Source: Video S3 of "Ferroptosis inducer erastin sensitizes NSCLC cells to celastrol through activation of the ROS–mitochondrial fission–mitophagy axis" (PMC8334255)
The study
The authors treat human non-small-cell lung cancer cell lines with two compounds, erastin (a ferroptosis inducer) and celastrol (a plant triterpene), alone or together, and test what happens to the cells and by which mechanisms.

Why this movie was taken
It is one of four movies of HCC827 cell morphology (untreated, erastin, celastrol, both). By its caption this one is celastrol alone; no label in the frames confirms the treatment. The dose is not stated for the movie; 1.25 µM celastrol was chosen for most experiments. Imaging appears to be the quantitative holographic phase microscopy used for the matching figure, shown as a single tilted 3D surface view. No fluorescent marker is mentioned; colour reports cell height, from black (0 µm) through red to white (24 µm). The upper bar gives lateral scale (0 to 200 µm), but the view is in perspective. 38 frames; frame interval and total duration are not given (the related still-image experiments used 24 h treatment).

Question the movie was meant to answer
Does celastrol alone change the shape, height or number of HCC827 cells over time, and if so how?

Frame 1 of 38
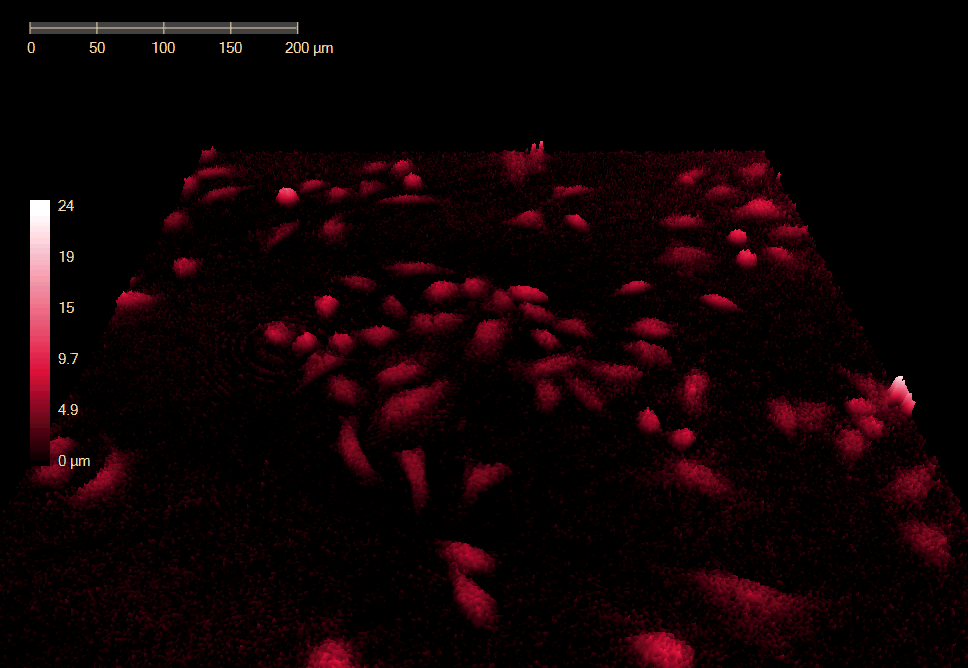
HCC827 cells are human lung adenocarcinoma cells that depend on a mutant, constantly active EGFR. They grow attached to the dish, where integrin adhesions and the actin cortex hold each cell flat, and they normally round up to divide and then respread. Here they are mostly in that attached state: dozens of cells, far from confluent, lie as low oval, polygonal or elongated mounds roughly 4-8 µm high. Some sit in a loose central island and others alone with room to spread, as the long, low cell in the foreground does.

A few cells are compact and taller, near 10 µm. They could be in mitosis, still settling, or losing adhesion, and one frame cannot separate these. The near-24 µm peak at the field edge may be a cell clump or a phase error.

In other work, celastrol disturbs HSP90-Cdc37 chaperoning, on which mutant EGFR leans, and raises oxidative and protein-folding stress. The movie asks whether celastrol alone makes cells retract, round, die or stop dividing. Height is calculated from the optical delay through each cell, so denser contents can also read as taller. No widespread rounding is visible yet, so this looks like a largely healthy starting population, though the time since dosing is unknown.

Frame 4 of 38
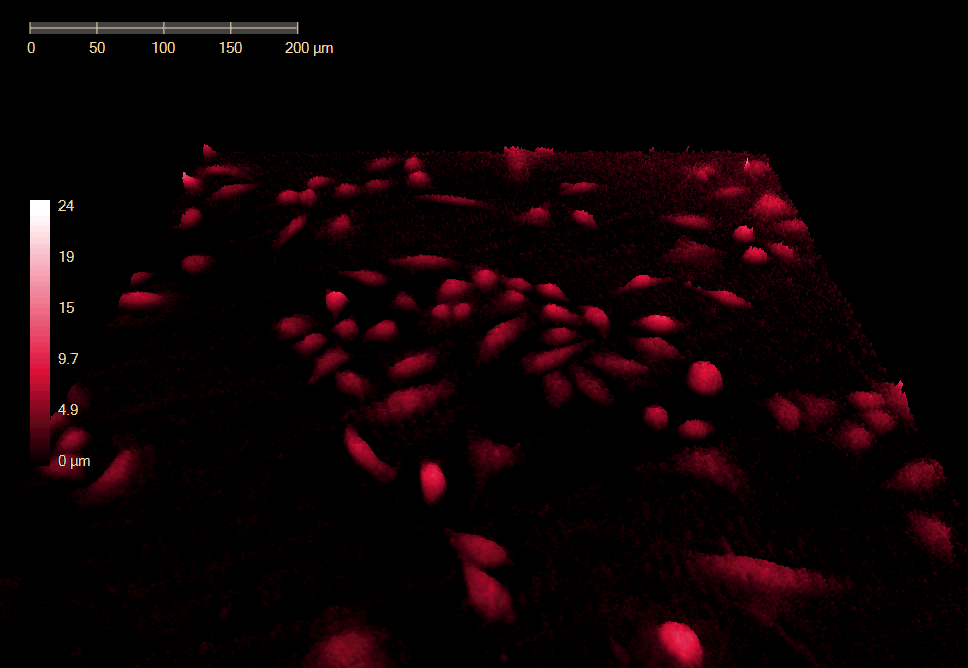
The cells are still cycling: two divisions have just finished. The tall, compact cell at the back left is replaced by two smaller cells side by side, which then sink lower as they respread, so that cell was in mitosis. A similar pair of small, round cells appears briefly at the back of the central island and flattens. Any celastrol effect has therefore not yet blocked all cells from completing mitosis.

Other cells are leaving the spread state. The lone elongated cell below the island shortens early into a tall oval and stays so, while a spread cell at the island's edge becomes a sphere about 8 µm high only at the end. At the front margin of the field, a large cell pulls in its edges and thickens from about 8 to 10 µm. All are probably releasing adhesions while cortical myosin tension rises, as in mitotic rounding, but drug-induced retraction could look the same. Daughters or respreading would favour mitosis.

Most neighbours remain spread. The near-24 µm edge peak has collapsed, which favours a phase error.

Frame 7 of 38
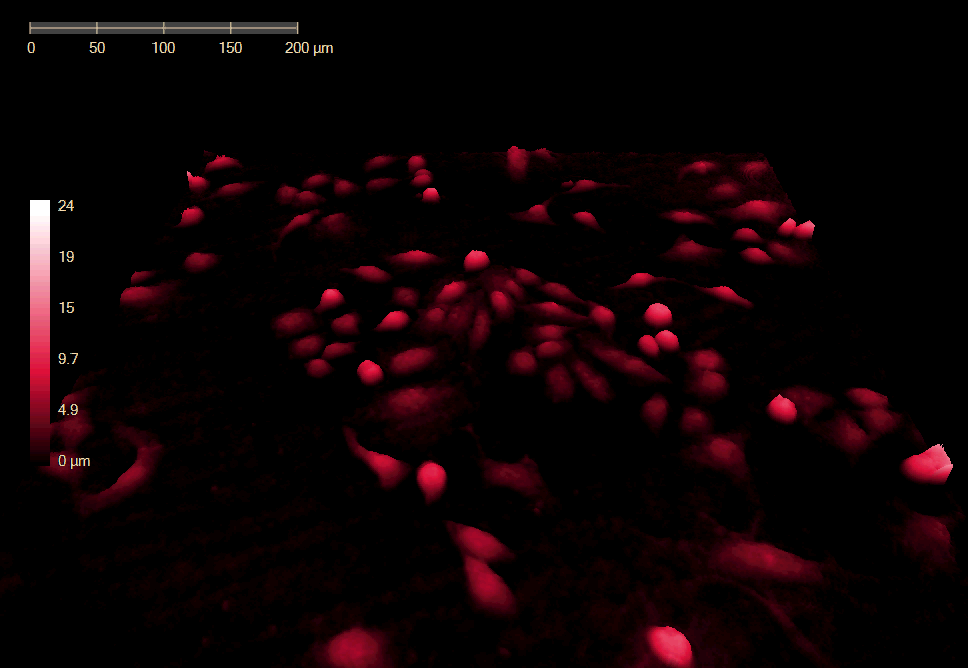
The cells are actively proliferating, with one division after another completing around the central island. The sphere at the island's edge is replaced by two low daughters, confirming that it was mitotic. Two elongated island cells each give way to a pair of small round cells in a single step, and these pairs then flatten. Beyond that edge, two spread neighbours round up together; the lower one becomes two cells while the upper is still round. Mitotic rounding, cytokinesis and respreading therefore all still work. Since mitosis in human cells commonly takes about an hour, the frames are probably tens of minutes or more apart.

New round cells at the back and left of the island are probably entering mitosis, but have no daughters yet. The lone cell below the island behaves differently: it stays a tall oval that still tapers at its ends, so it is probably a poorly spread interphase cell rather than one held in mitosis. The large front-margin cell also stays tall, at about 11-12 µm, without daughters; the field edge cuts it off, so slow mitosis and weak adhesion cannot be told apart. Most others remain spread.

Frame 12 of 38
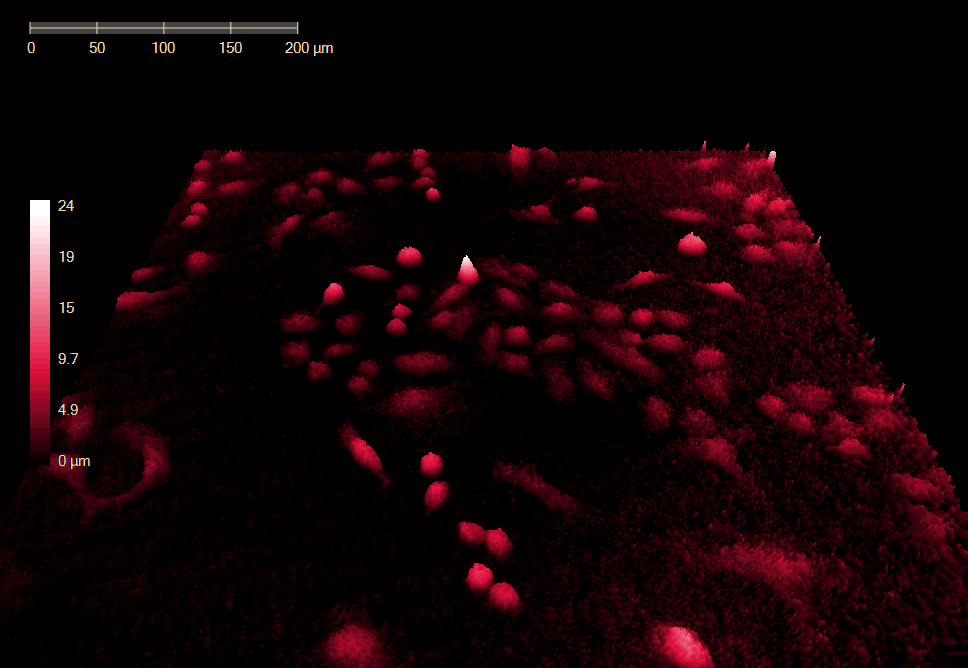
The population is still dividing briskly. The lone cell below the island becomes fully rounded, then splits into two daughters that separate, so it was probably a poorly spread interphase cell before mitosis. The upper round cell beyond the island's edge also divides, as do round cells on the island's left, in the cluster to its right and at the field margin. The two touching foreground cells divide one frame apart, perhaps because they are sisters with similar cycle timing. Most rounded cells yield daughters within one or two frames, so spindle assembly and cytokinesis still work, and celastrol has not imposed a general mitotic block.

Two cells are exceptions. The round cell at the back of the island stays round without dividing and ends as a sharp point above 20 µm, which could be delayed mitosis or early death, though so sharp a peak may be a phase error. The large front-margin cell has now stayed tall for about eight frames without dividing, far longer than its neighbours take, so delayed mitosis or lost adhesion is possible. Two newer round cells near the island have no daughters yet. Background noise makes heights on the right unreliable at the end.

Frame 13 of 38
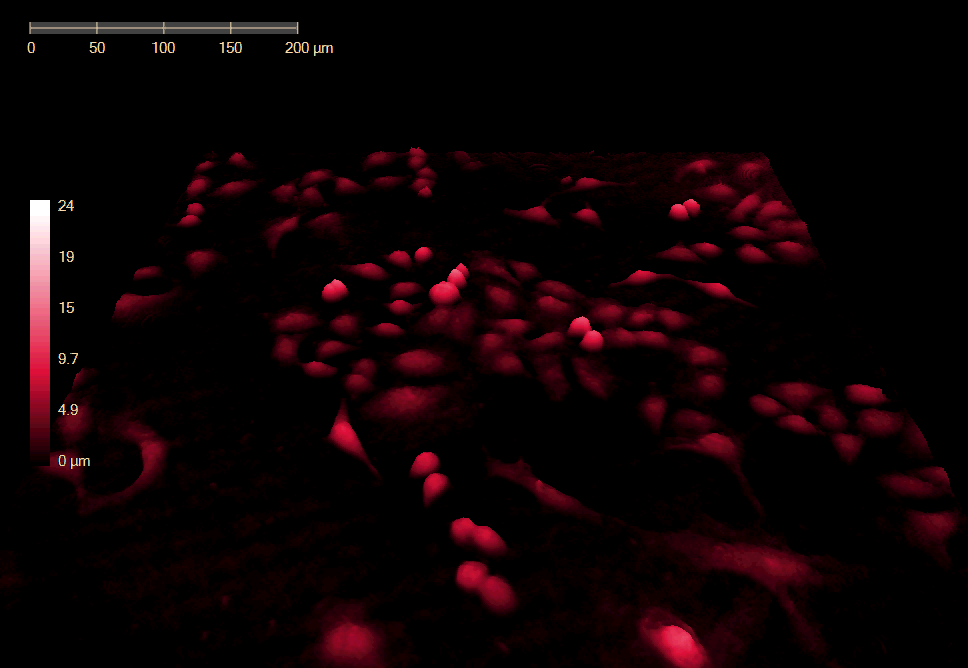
The cells are still moving from a flat shape through mitosis to two daughters, and the exception at the back of the island no longer stands out. The round cell that ended as a sharp peak is replaced by two small touching cells, so it was probably in slow mitosis rather than dying. The neighbouring round cell toward the island's left also divides, while the one at the left edge stays round without daughters.

Two spread cells, one on the island's right side and one beyond it, each appear to give way to a tall round pair. If so, mitotic rounding, chromosome separation and cytokinesis all fit within one frame interval. The isolated round cell near the second is replaced by two low cells, as expected if its daughters regained adhesions and respread.

The foreground daughters remain compact and close together. With the background noise gone, most other cells are clearly still spread, so celastrol alone is causing no general retraction or mitotic block yet.

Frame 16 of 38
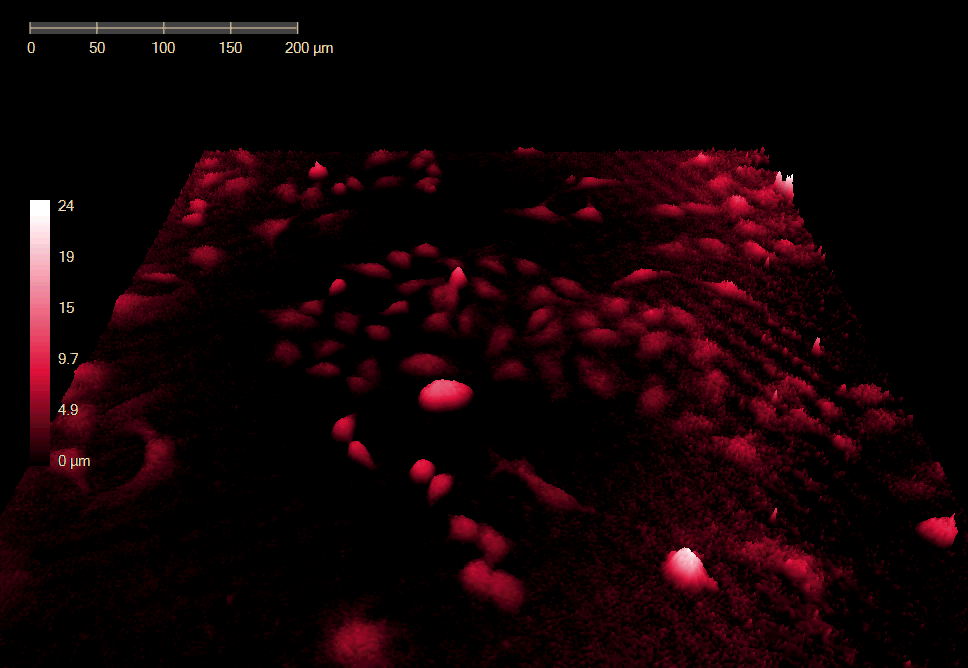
The cells are still completing mitosis and readhering, with no sign yet of a celastrol block. The spindle-shaped cell at the island's lower left stays spread at first, then becomes a sphere, and one frame later is two daughters. The round cell on the island's left edge, which had no daughters in my last note, also gives way to a small pair. On the island's right side and beyond it, the tall round pairs sink back to their neighbours' height, as expected when daughters rebuild adhesions and cortical tension falls.

A very broad, flat cell at the island's lower edge pulls up abruptly into a tall oval in the last frame. Mitotic entry is likely, and its size suggests it may be polyploid, but no daughters are visible.

The large front-margin cell, tall since early in the movie, shifts abruptly toward the island and rises from about 11 to about 22 µm without dividing. Having stayed compact for some twelve frames, it is behaving unlike the quick dividers around it. Its lumpy surface at first could reflect blebbing, so a prolonged mitosis, weak adhesion and early death all remain possible. Background noise again limits judgement on the right.

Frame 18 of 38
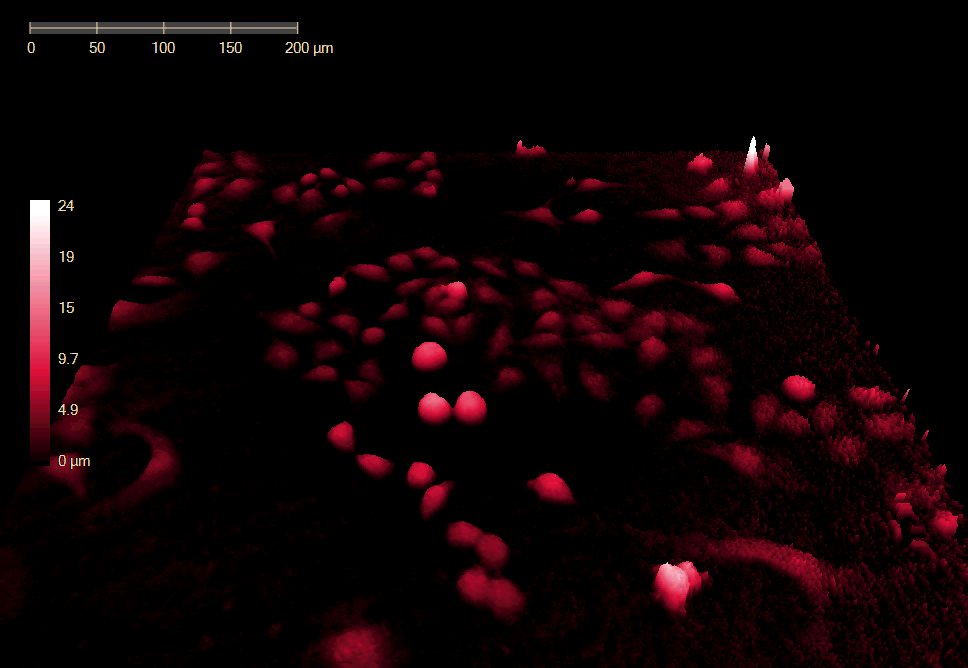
The broad cell at the island's lower edge was indeed entering mitosis. It draws in from a tall oval to a sphere, then gives way to two similar-sized daughters, so the mitotic cortex, spindle and cleavage furrow all work even in this outsized cell. Each daughter is about as big as an ordinary mitotic cell, which fits my polyploidy guess, although size alone cannot show DNA content.

The neighbour just behind it rounds up as those daughters appear, and another cell rounds up beyond the island's right side. The elongated cell below the island thickens, then pulls in its long ends to become tall and compact. All three are probably entering mitosis, but none has daughters yet. A round cell at the back left also becomes two lower cells.

The tall foreground cell differs. After two more frames it becomes irregularly lobed, without clean daughters. Blebbing, abnormal or late cytokinesis and phase error all remain possible. Most other cells stay spread, so celastrol still shows no general block or killing.

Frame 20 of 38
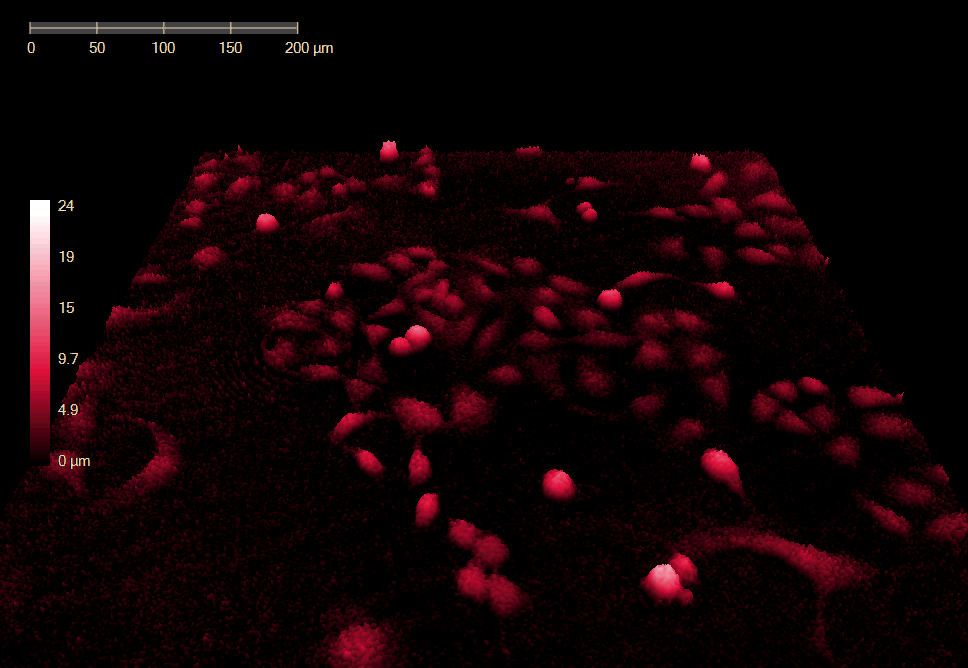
The rounded cells keep passing through mitosis, and two of the three I was waiting on now divide. The round cell beyond the island's right side becomes two small daughters, which settle low within a frame. The sphere behind the outsized daughters holds for one frame, then becomes a touching pair. The outsized daughters themselves drop and broaden straight away, as expected when cortical tension falls and integrin adhesions re-form. A cell at the back also becomes a small pair.

New cells replace them: one at the back left, one on the island's right side and a spread cell beyond it pull up, the last still trailing a tail. The once elongated cell below the island is now a sphere, without daughters.

The tall foreground cell now resolves into a large round body with two smaller, unequal lobes that persist, so a phase error looks less likely. Abnormal, perhaps multipolar, division or large blebs before death could both explain it. It remains an isolated case, so celastrol still shows no general mitotic block.

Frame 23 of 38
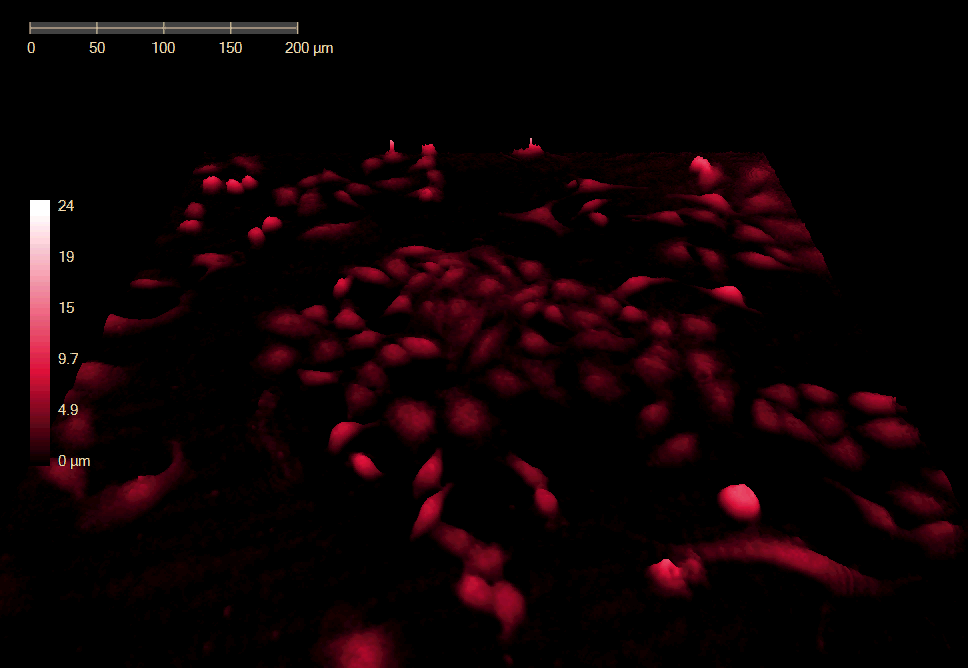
The cells keep dividing, and the two populations of rounded cells now separate more clearly: those that finish mitosis and respread, and one that is failing. The sphere below the island becomes two touching daughters, which stay compact for another frame and then lengthen into low, tapered cells, as expected when cortical tension falls and new adhesions form. The round cell on the island's right side divides and flattens, a second small pair appears beside it and sinks too, and the round cell at the back left holds for two frames before giving two daughters. Beyond the island's right side, the tailed cell finishes retracting into a sphere, probably entering mitosis.

The tall foreground cell goes the other way. Its side lobes slump first, then its main body shrinks into a ragged, pitted mound without spreading. That favours death, with loss of contents or fragmentation, perhaps after a failed mitosis, over a viable multipolar division. Celastrol could contribute, but one isolated death cannot show it.

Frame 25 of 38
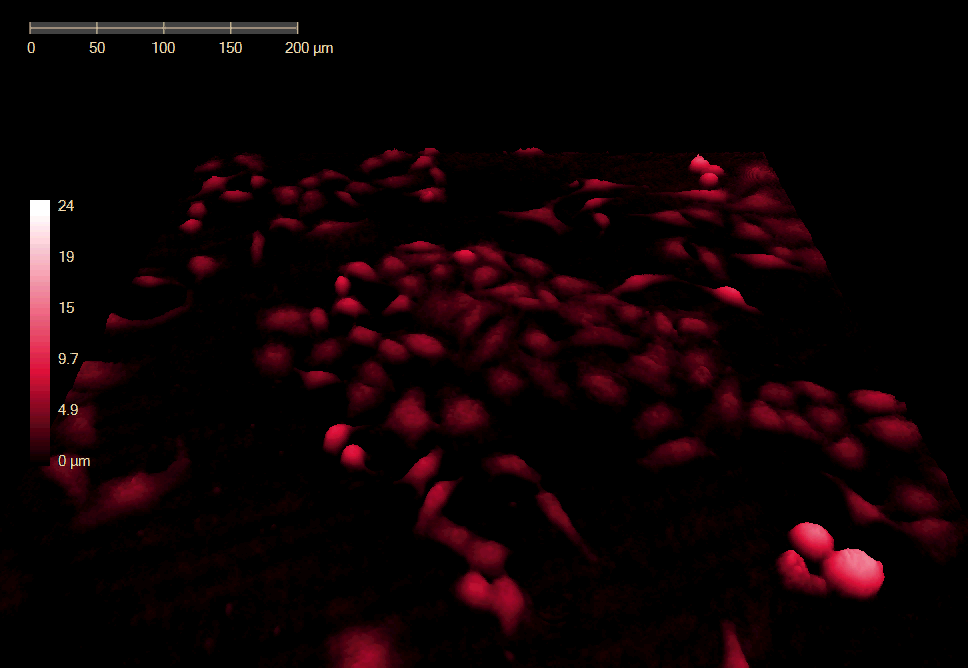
The very large, elongated foreground cell abandons its spread shape. It draws in its long ends to a thick rod, then within one more frame becomes a sphere, roughly 15 µm high. Myosin-driven cortical contraction with loss of adhesions explains this; mitotic entry is likely, but daughters are needed to exclude drug-induced retraction. As it shortens, the ragged dying cell moves the same way and stays lobed beside it, so it is probably being pulled along. The existing round cell ends up touching them too, still undivided, consistent with a mitosis in progress or delayed.

Earlier divisions end normally: small round cells at the back left sink and broaden, and one tapered daughter below the island extends a long process while its sister separates. At the back right, a spread cell rounds up and becomes two in the next frame. The tall cell touching it behaves differently: it has stayed rounded since about frame 19 with no daughters, so it may be delayed in mitosis or losing adhesion.

Of the two sisters born at the island's lower left, one thickens into a compact body with a thin tail while the other stays tapered. Their tethers show that both are still attached. Most others stay spread, so celastrol still shows no general effect.

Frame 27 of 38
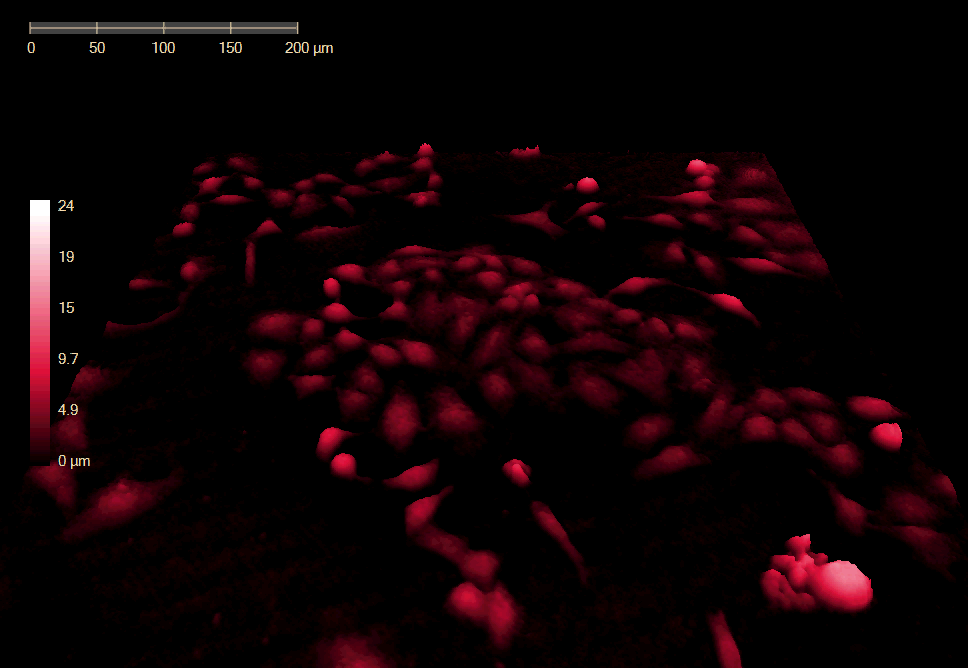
A second foreground cell now appears to be dying. The smooth round cell touching the ragged one breaks up within one frame into a cluster of unequal lobes, which then project further, with no clean daughters. If it had entered mitosis, it did not complete it. This looks like blebbing, in which actomyosin contraction pushes out weakly anchored membrane. In other cells, apoptotic caspases drive this by activating ROCK1 [PMC8087448], but shape alone cannot identify the death pathway or exclude a failed mitosis. The large sphere beside them stays smooth and undivided.

Elsewhere the cycle continues: a spread cell at the far right edge and one at the back round up, probably entering mitosis, and a small pair appears within the island. A curved cell below the island shortens stepwise into a small compact body; mitosis or retraction could explain it. The compact cell at the island's lower left keeps its thin tail, so it remains attached. The tall cell at the back right is still rounded, with no daughters. Two adjacent deaths hint at toxicity, but most cells remain spread.

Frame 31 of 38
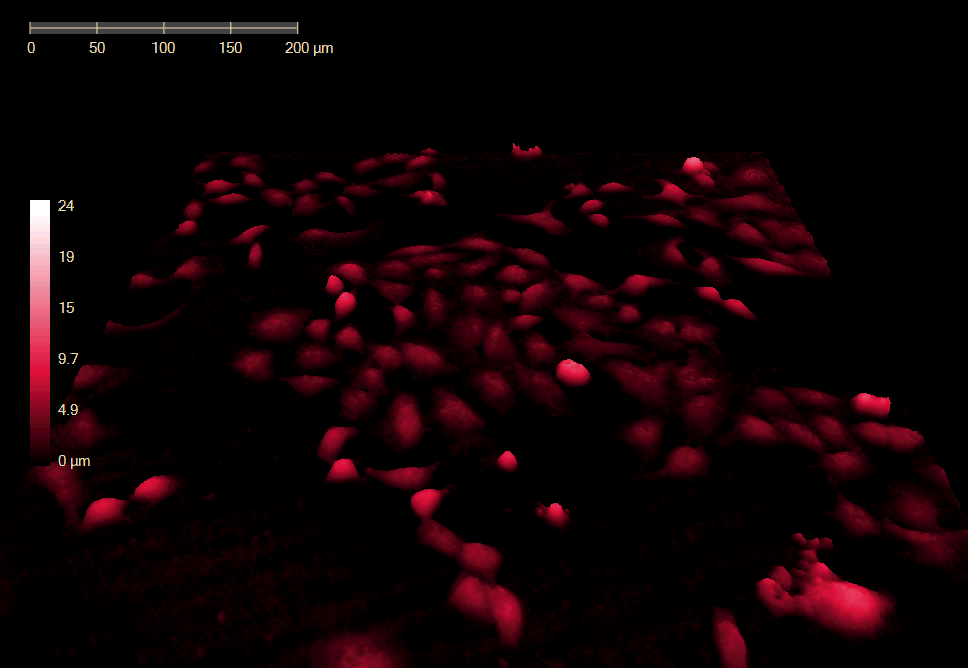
The population now shows both outcomes side by side: most rounding cells divide, while the two cells just below the island appear to die. The tapered cell there collapses within one frame into a small, blebbed cluster, then shrinks to a compact remnant. The nearby curved cell, already compact, sheds a fragment and ends as a small round body, which makes death likelier than mitosis. These are the sisters born there earlier. In cisplatin-treated colon cancer cells, sisters also die at correlated times, and closeness does not explain it [PMC6299096]. The blebbing suggests apoptosis but does not establish it, and celastrol could contribute.

The large foreground sphere forms two big lobes for a single frame, then shows one smooth body again and lowers beside the dying cells. It has probably left mitosis and begun readhering. A cleavage furrow that opened and then regressed would look like this, although one daughter could be hidden behind the other.

Elsewhere, the spread cell at the left foreground rounds up, holds for a frame, then divides into daughters that separate and flatten. Further divisions at the back, beyond the island and at the far right argue against a general mitotic block.

